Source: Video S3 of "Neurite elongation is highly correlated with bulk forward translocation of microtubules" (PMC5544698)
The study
The authors film cultured chick sensory neurons and Aplysia bag cell neurons on growth-supporting substrates and measure how microtubules and other neurite components move, and how this relates to the behaviour of the growth cone.

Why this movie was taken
It is the chick example for a comparison of the two species. An untreated dorsal root ganglion sensory neuron from a day 10-11 chick embryo, grown on laminin/poly-ornithine, was microinjected with rhodamine tubulin, so that microtubules appear as fluorescent speckles. Top left: DIC, showing the outline of the axon and growth cone. Top right (MT): filtered tubulin fluorescence of the same field, in greyscale. Below each is its kymograph, a still picture summarising the whole recording, with position along the neurite horizontal and time vertical. Images are 10 s apart, 16:50 min in total; clock in min:s at top left. Scale bar (bottom right) 10 µm.

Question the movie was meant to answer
Do microtubule speckles in the axon and in the growth cone move, in which direction in each region, and how does any movement compare with what the growth cone does?

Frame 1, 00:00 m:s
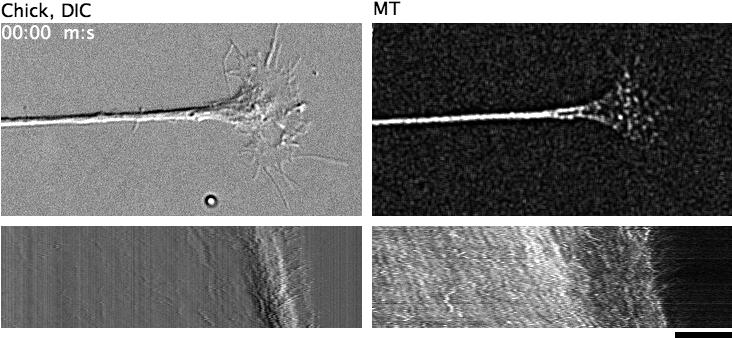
This chick sensory neuron is at its growing end: a straight axon, packed with microtubules, opens into a growth cone that explores the laminin. In such neurons, actin polymerises at the leading edge and flows rearward under myosin II, adhesions turn that flow into traction, and microtubules enter from the axon to carry cargo and consolidate new axon behind. Microtubules could advance by adding tubulin at their tips, by sliding individually under motors, or by being carried forward as a whole network. Rhodamine tubulin helps separate these, because a speckle incorporated in the lattice moves only if the polymer itself moves.

At the start the growth cone is spread and apparently active, with filopodia radiating from a ruffled margin in DIC. Tubulin is dense along the axon, splits into strands at the axon's neck where the bundle splays, and breaks into separate speckles in the central growth cone; little reaches the filopodia, which are normally actin-based.

One frame cannot show motion, but the kymographs already summarise the recording, and they show two directions. Along the axon and into the central growth cone the tubulin streaks slant distally, so that lattice moves forward. Ahead of the tubulin front, thin DIC and tubulin streaks slant the other way, toward the axon, as expected if retrograde actin flow sweeps filopodia and stray microtubules back. The front itself advances more gently than the axonal streaks.

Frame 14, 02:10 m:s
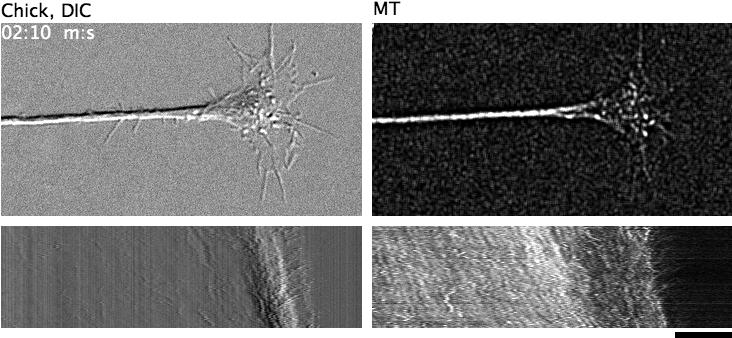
The growth cone spends these two minutes exploring more than advancing. Filopodia extend, swing and disappear within tens of seconds while the broad front nearly holds its place; several new side filopodia also sprout from the distal axon, so actin protrusion is not confined to the tip. Actin assembly at filopodial tips, opposed by retrograde flow, probably drives this turnover.

The axon's contents move forward all the same. A refractile organelle in the neck advances by about 1.4 µm, close to the distal slant of axonal tubulin in the kymograph, so organelle and microtubules are probably carried together. The bundle still splays at almost the same point, so the fork is not a fixed mark on the lattice. Speckles in the central growth cone rearrange and change brightness too much to follow individually with confidence.

Faint tubulin lines run intermittently along some lateral filopodia from 00:20, and at 01:40 one line in the periphery bends back on itself. Kymograph streaks ahead of the tubulin front slant rearward from about 01:30, at 1–2.5 µm/min. Dynamic microtubules probably probe the periphery by tip growth and are pushed back by actin flow, although unpolymerised tubulin could contribute.

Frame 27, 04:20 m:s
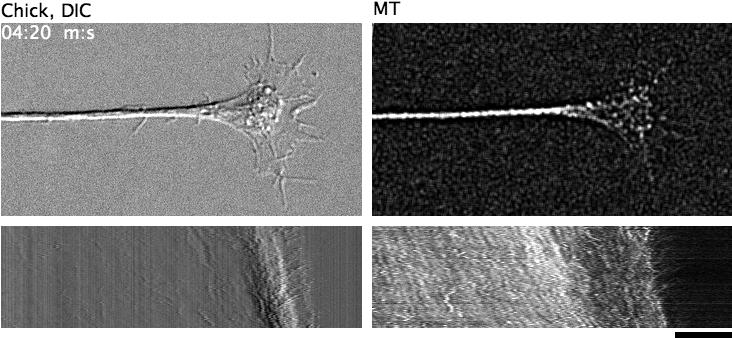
The growth cone is tidying its interior while its edge keeps turning over. Granular organelles, scattered through the growth cone at 02:10, gather by about 04:00 into a compact central cluster behind a thin, clear margin, and the neck becomes smoother. This could be early consolidation, with organelles and microtubules gathering as the rear of the growth cone is shaped into axon, although a slight focus change could exaggerate the clustering in DIC.

The microtubules hint at the same process: the point where the axonal bundle splays lies about 1 µm further distally, and a smooth strand lines one side of the neck. The organelle in the neck advances by a similar 1 µm, as does the axonal tubulin slant in the kymograph, so forward movement of the bundle explains the shift without zippering, though zippering could add to it. Ahead of the tubulin front, faint tubulin streaks still slant rearward near 03:20, so the periphery and the axon move in opposite directions.

Most side filopodia on the distal axon have withdrawn, so few of these probes last.

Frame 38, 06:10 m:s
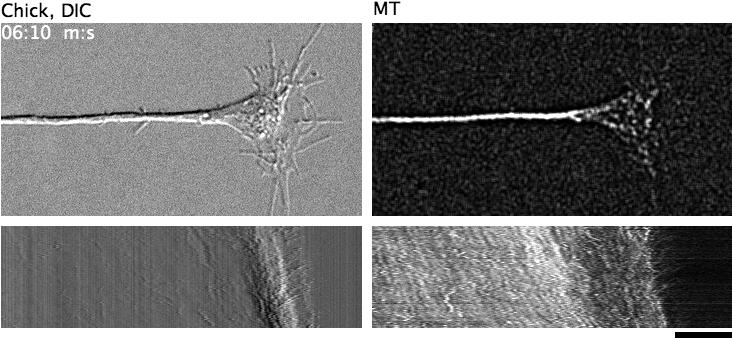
The axon is shifting sideways as well as feeding its tip. Between 04:20 and 06:10 the bundled shaft moves laterally by roughly 0.5–1 µm and gains a shallow bend near the neck, while a particle on the substrate stays put, so this is not stage drift. The distal axon therefore appears only loosely held by the laminin, and its microtubule bundle moves with it. An uneven pull by the growth cone is a likely cause: a veil spread between filopodia on the flank it shifts toward at 05:20–05:30, then broke up into separate filopodia. Local loss of adhesion or tension could contribute.

Along the axis, the splay point ends roughly 1–1.5 µm further distally after fluctuating, while the front of the speckled region hardly advances and the neck organelle, which had been moving steadily, nearly stops. The kymograph slant in the distal axon is also shallower here. Zippering is therefore a better explanation of the fork's shift in this interval than it was before.

The organelle cluster loosened by 04:40, and organelles later refilled the central wedge, so that clustering was transient and not lasting consolidation.

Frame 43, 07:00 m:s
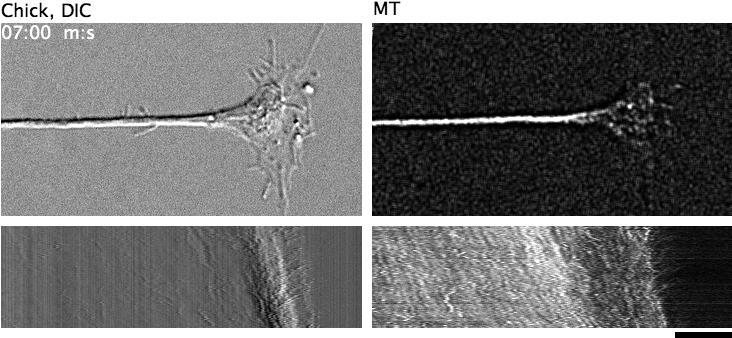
The growth cone pulls in much of its periphery and turns part of its margin into ruffles. Front filopodia that extended well beyond it at 06:10 shorten or vanish, and thick, strongly refractile folds appear at the leading margin at 06:50–07:00. These folds are probably actin-rich membrane lifting off the laminin where adhesion is weak, a phase that would give little traction. Microtubules in the periphery go with it: a tubulin line that reaches far out along a front filopodium at 06:40 has drawn back by 2–3 µm at 07:00, when a tubulin spot lies at a refractile fold. Rearward actin flow or shortening from the tip could each do this.

The microtubule array narrows at the same time. Tubulin speckles leave the outer part of one flank, and by 07:00 the fork at the neck has almost closed into a tapered strand while DIC shows the neck slimming. Myosin II contraction could squeeze the splayed microtubules together. Because the fork was still open at 06:50, this favours zippering over bulk advance for this step, though dimmer tubulin in one frame may exaggerate it.

The axon shifts sideways by another roughly 0.5 µm, confirming that it is loosely held. Its fork hardly moves distally, but the neck organelle resumes its advance by about 0.5 µm, so forward movement of the axon's contents probably continues behind the retracting edge.

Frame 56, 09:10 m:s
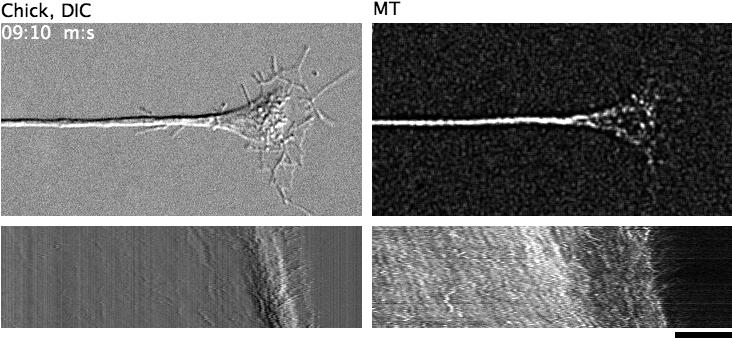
The growth cone recovers from its retracted, ruffling phase without gaining ground. The refractile folds at the margin are replaced by 07:20 by a thick ridge that lies across one flank until about 07:50 and fades by 08:00–08:10. A short tubulin line lies along this ridge, and its outer end moves rearward by roughly 2 µm between 07:00 and 08:10. Membrane, and the microtubule with it, are probably swept toward the centre by retrograde actin flow. New filopodia later reach well beyond the front, so actin protrusion is again directed outward along the substrate. Organelles remain packed in the central wedge.

The central microtubules spread again. The fork reopens clearly by 08:00, so the closure at 07:00 was brief and does not show lasting zippering. The axonal bundle's splay point and the front of the speckled region both fluctuate with little net advance.

Beaded tubulin extends into one lateral protrusion, bright from 07:10, and recurs there through 09:10, outlasting the earlier intermittent probes. Microtubules have probably entered it repeatedly, perhaps along actin bundles. Meanwhile the neck shifts roughly 0.5 µm toward that flank and the axon's shallow bend straightens, consistent with a renewed pull from that side or a relaxing pull opposite; force is not measured here.

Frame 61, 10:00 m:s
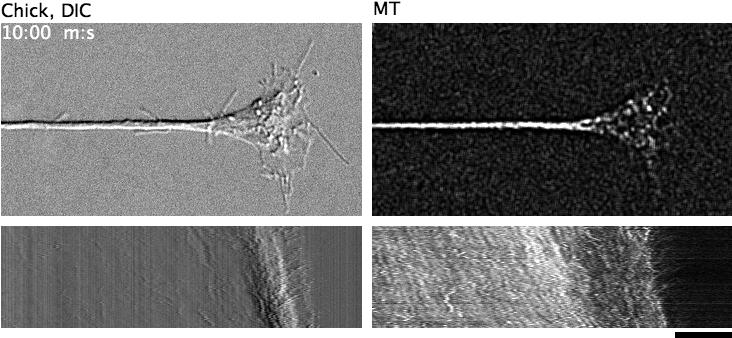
The growth cone shifts from recovery to renewed exploration, with its contents beginning to spread outward behind it. A front filopodium lengthens by roughly 4 µm between 09:20 and 09:40, then stalls at about 10 µm long while an earlier long neighbour is gone. Such rapid growth probably means that tip actin assembly briefly outpaced retrograde flow. By 10:00 new side filopodia also stand on the distal axon.

Organelles loosen from their packed wedge toward both flanks, and at 09:50–10:00 tubulin speckles lie 1–2 µm further forward on the flank opposite the tubulin-bearing lateral protrusion. Microtubule tip growth, sliding or bulk movement could all place them there. Along the growth axis, in contrast, the kymograph shows faint tubulin ahead of the front moving rearward from about 09:10, at 1–2 µm/min, so microtubules that enter the periphery are still being carried back.

The neck and axon shift another 0.5–1 µm toward that protrusion, which persists with faint tubulin beads, again consistent with a pull from that side. The splay point moves distally by perhaps 0.5 µm at most, within its usual fluctuation, so forward transport remains unresolved here.

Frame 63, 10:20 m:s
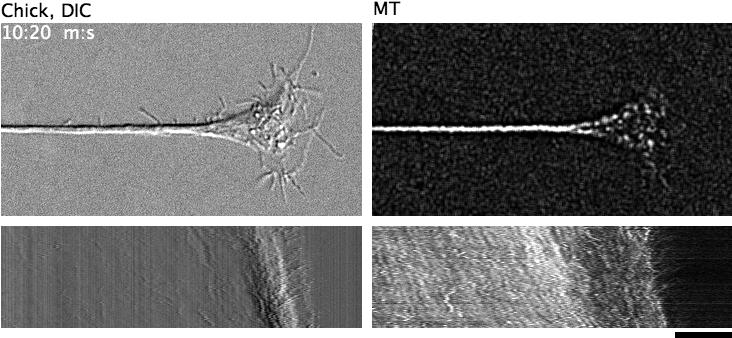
The growth cone redistributes its exploration rather than advancing. A filopodium on the flank opposite the tubulin-bearing protrusion lengthens by at least 3 µm in 20 s and reaches the edge of the field, while the long front filopodium of 10:00 withdraws by about 1.5 µm. The lateral protrusion breaks into a fan of short filopodia, suggesting that actin assembly and retrograde flow are balanced separately in each filopodium.

Microtubules keep probing the protrusion: the faint tubulin line bends distally and reaches further outward by 10:10, and persists at 10:20. Tip growth or capture along a newly angled actin bundle could explain this.

The axon moves another roughly 0.5 µm toward that flank, mostly in the first 10 s, without comparable stage drift. By 10:20 the fork opens about 1 µm further back, reversing the slight distal shift noted at 10:00. Local unzipping as the neck is pulled sideways is more likely than backward microtubule transport, so fork position is a poor measure of bulk movement.

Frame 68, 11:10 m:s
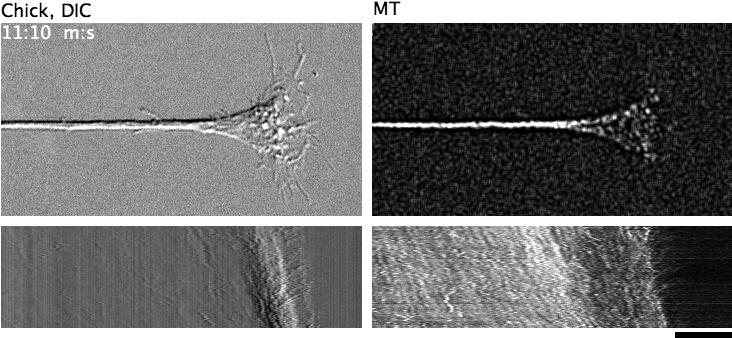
The growth cone shifts its balance between flanks, and the axon reverses its sideways drift. The shaft settles slightly toward the tubulin-bearing protrusion until 10:30, then swings back by about 1 µm, mostly after 10:50, while the substrate particle stays put. Meanwhile the tubulin line in that protrusion shortens from 10:40 and is gone by 11:00. Its microtubules probably depolymerised or were swept back with actin flow, so they were not captured for long.

Lost adhesion on that flank, or a pull from the opposite one, could explain the swing. The opposite flank's old filopodium bends and shortens by 10:50, a poor candidate for pulling, but a new one grows beside it and both stand long by 11:10. The front filopodium largely withdraws.

Faint tubulin recurs in a persistent side filopodium on the distal axon; a microtubule or free tubulin could give this. The fork and speckle front show no net advance beyond their fluctuation.

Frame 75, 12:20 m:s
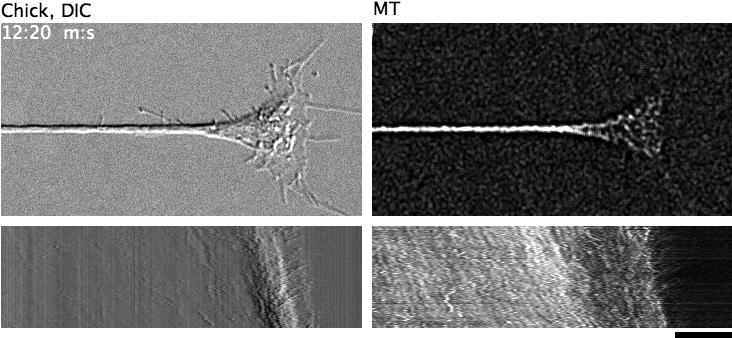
The growth cone redirects its exploration forward, and its microtubule array seems to follow by a small step. A front filopodium grows past the edge of the field by 12:00, adding at least 3 µm in about 20 s, while the long filopodia on one flank shorten before a new one extends there. On the other flank a filopodium swings from sideways to distal and lengthens.

The splay point, the neck and the front of the tubulin speckles now each lie roughly 0.5–1 µm further distally, mostly after 11:40. Because they shift together, this fits forward movement of the array better than fork changes alone did, but microtubule tip growth could carry the front forward, and the shift barely exceeds earlier fluctuation.

The axon moves about 0.7 µm toward the flank with the swinging filopodium, much of it in the last 10 s, while the substrate particle stays put. A renewed pull there is plausible. Faint tubulin enters outer protrusions briefly around 12:10, again without lasting capture.

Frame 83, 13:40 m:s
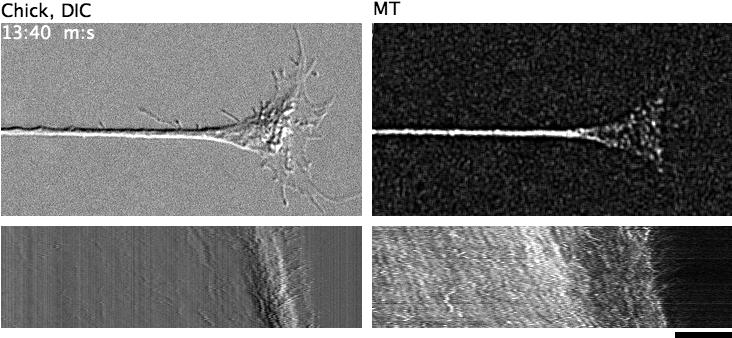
The growth cone's rear narrows into axon while its front stalls. The splay point and DIC neck each move roughly 1 µm distally, mostly by 13:10, but the speckle front barely advances and organelles pack tightly behind it. Tubulin streaks in the axon slant distally at about 0.7–0.8 µm/min here, enough to carry the neck this far without zippering. The uneven change is therefore what a forward-moving axonal array would give when the front does not keep up; squeezing or zippering of the neck may add to it.

Microtubules again probe the periphery: a faint tubulin line reaches far along one lateral filopodium by 12:50, then fades by 13:00 and recurs only weakly. Tip growth followed by shortening is likely. That filopodium swings backward, while the front filopodium withdraws at least 5 µm after 13:00.

After 13:10 the axon shifts about 0.6 µm toward the opposite flank, where the long filopodium is bowed and so probably not pulling tautly. A side filopodium on the shaft keeps its tip in place, suggesting local adhesion too weak to hold the axon still.

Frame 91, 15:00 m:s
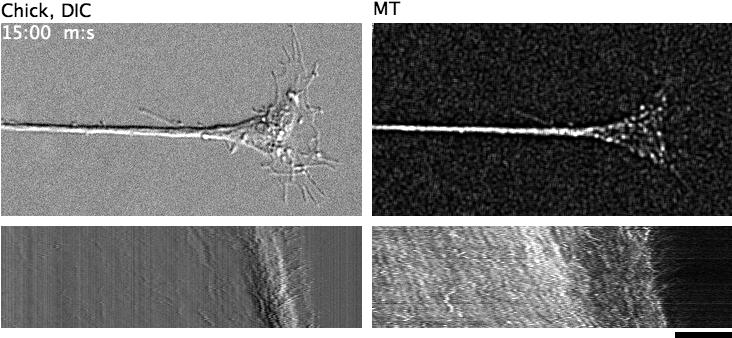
The growth cone unpacks its centre and rebuilds its periphery without a clear front advance. Organelles packed together at 13:40 loosen by 14:10 and spread along both flanks by 15:00. Refractile bumps on the forward margin from 14:50 may be ruffles or organelles. The long, bowed filopodium holds until 14:20, shortens by 14:30 and is replaced by a fan of short ones.

Microtubules spread similarly: at 15:00 strands of speckles line both flanks, and a faint tubulin line runs outward toward the new fan. The splay point moves distally by roughly 1 µm, mostly after 14:30, while the speckle front hardly moves. A small swelling on the axon near the neck also edges distally between 14:30 and 15:00, as axonal tubulin does in the kymograph, so bulk forward movement suffices; zippering is possible but not needed.

The shaft swings about 0.6 µm away from the bowed filopodium, much of it before that filopodium is lost, so its withdrawal did not start the shift. By 15:00 tubulin forms a line along the persistent axonal side filopodium. This strengthens the earlier microtubule interpretation, probably tip growth.

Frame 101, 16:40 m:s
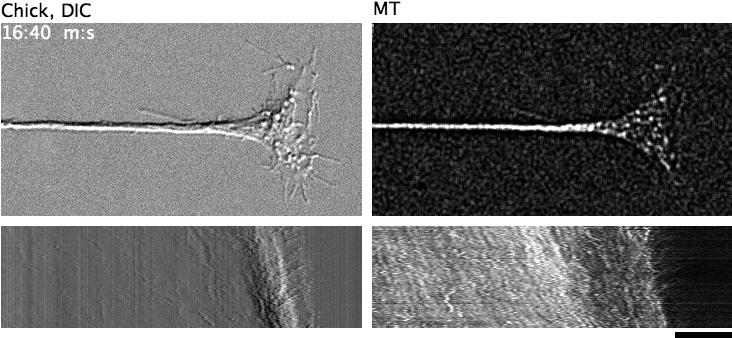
The growth cone turns its rear into axon as its front continues to explore. The fork of the bundle moves up to about 1 µm distally and the wider part of the neck slims over roughly 2 µm, while the speckle front gains little. A swelling on the axon just behind the neck moves distally by about 1.5 µm over the same time, so the axon itself is sliding forward into this region, and zippering need only refine the neck's shape. The kymograph, which covers the whole recording, agrees: distally slanting tubulin streaks run throughout the axon. Because speckles mark the lattice, they show forward movement of the axonal array at roughly 0.5–1 µm/min, about two to three times the 0.2 µm/min at which the tubulin front advances. Inside the growth cone, rearrangement obscures individual paths.

A smooth tubulin strand lines the rear of one flank by 16:10 and extends outward at its tip, probably as bundled microtubules. Filopodia still turn over within tens of seconds. A tubulin spot on the opposite flank coincides with a refractile swelling by 16:40, perhaps microtubule fragments or trapped free tubulin. The shaft shifts about 0.5 µm toward its persistent side filopodium, mostly after 16:20, while that filopodium's tip stays put and keeps its faint tubulin line.

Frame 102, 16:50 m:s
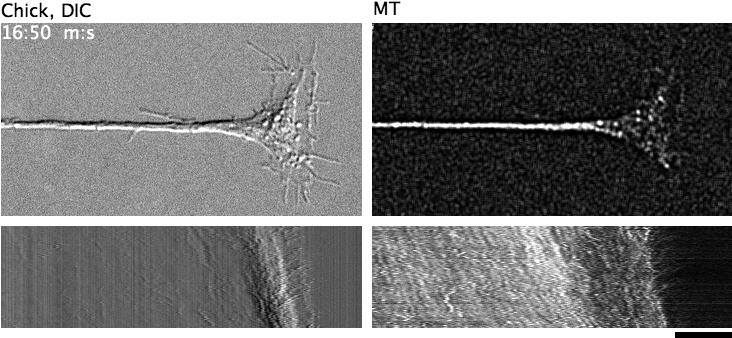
The growth cone is still exploring rather than stepping forward as the recording ends. A filopodium about 8 µm long stands out at its rear flank, but a similar one was already there at 16:20–16:40, fainter at 16:40, so sharper focus rather than sudden growth makes it conspicuous. A short filopodium about 3 µm long does appear within 10 s on the axon opposite the persistent side filopodium, probably by rapid tip actin assembly.

The tubulin line in that persistent filopodium almost disappears although the filopodium remains. Its microtubule probably shortened or left focus, so lasting capture is not shown. The smooth flank strand becomes beaded again, making stable bundling there less certain. The shaft shifts another roughly 0.3 µm sideways, with no clear distal step.

Over the whole recording, the kymographs show a reversal of direction along the neurite. Microtubules in the axon, and less clearly in the central growth cone, move forward as the growth cone advances by a few µm. In the periphery, filopodia and the microtubules that stray among them move rearward at roughly 1–2.5 µm/min, as retrograde actin flow would carry them. The pattern fits a growth cone that pulls the axonal array forward, but it does not identify the force.

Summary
The chick growth cone explores with actin-based filopodia while the axon's microtubule array moves forward into it and its rear is slowly remodelled into axon. Filopodia turn over within tens of seconds throughout, but the front gains only about 3–4 µm in 16:50. At 06:50–07:00 the growth cone partly retracts and ruffles, and its microtubule fork briefly narrows; a ridge bearing tubulin is then drawn rearward until about 08:00, when filopodia and fork have spread again. Organelles repeatedly pack centrally (04:00, 13:40) and disperse (10:00, 15:00). Faint tubulin repeatedly enters lateral protrusions; the longest-lasting, in one protrusion from 07:10, is lost by 11:00.

A refractile organelle in the neck advances about 4 µm in the first eight minutes, with a pause at 04:20–06:10, and a swelling on the axon moves at about 0.9 µm/min after 14:30. The axonal bundle's splay point fluctuates but advances roughly 6 µm overall, more than the speckle front and no faster than the axonal lattice behind it. Bulk forward movement can therefore account for the growth of the axon's end, with zippering or squeezing of the neck helping at times (04:20–07:00). The axon also swings sideways several times. Myosin contraction, adhesion and motors are plausible drivers, but none was tested here.

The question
Microtubule speckles move in both regions, but not everywhere in the same direction. In the axon they move forward: tubulin kymograph streaks slant distally over the whole recording, at roughly 0.5–1 µm/min. Growth at microtubule tips would not move lattice speckles this way, and organelles move with them. In the central growth cone the pattern also drifts forward, more slowly and less clearly, because speckles change between frames too much for me to follow them individually.

In the peripheral growth cone the direction reverses. Ahead of the tubulin front, faint tubulin streaks slant rearward at roughly 1–2.5 µm/min (clearest from 01:30, 06:40 and 09:10), alongside DIC streaks from filopodia and ruffles doing the same. Microtubules that stray into the actin-rich periphery are therefore probably swept back with retrograde flow. Meanwhile the tubulin front advances at only about 0.2 µm/min, so axonal microtubules go the same way as the growth cone but faster, and peripheral ones go the opposite way. The same opposed pattern, with rearward flow of about 3 µm/min and a peak forward flow of 0.5 µm/min, is reported for chick sensory neurons (PMC11524947). It fits a growth cone whose contraction pulls actin back and the axon forward, but whether microtubules push, are pulled or are carried along remains open in this movie.

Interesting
1. A side filopodium keeps its tip in place from 10:20 to 16:50, while its base appears roughly 3–5 µm further distally. The shaft may be moving forward past an anchored tip, as the kymograph slope would predict for this time. Confidence is moderate, because the base could slide or be remodelled. Tracking the base alongside beads on the axon and docked mitochondria would test this.

2. The axon swings sideways by 0.5–1 µm repeatedly, without matching stage drift. The swing itself is fairly certain; its cause, uneven traction or loose adhesion, is a guess. Traction-force microscopy, laminin dose changes and blebbistatin would help separate these.

3. Tubulin enters filopodia repeatedly but rarely stays; even the line in the anchored filopodium almost disappears by 16:50. Microtubules may probe these filopodia and then be cleared by shortening or by rearward flow. Confidence is moderate, since free tubulin or focus could contribute. Imaging EB3 comets with labelled actin, with and without low-dose microtubule-dynamics inhibitors or blebbistatin, would test this.

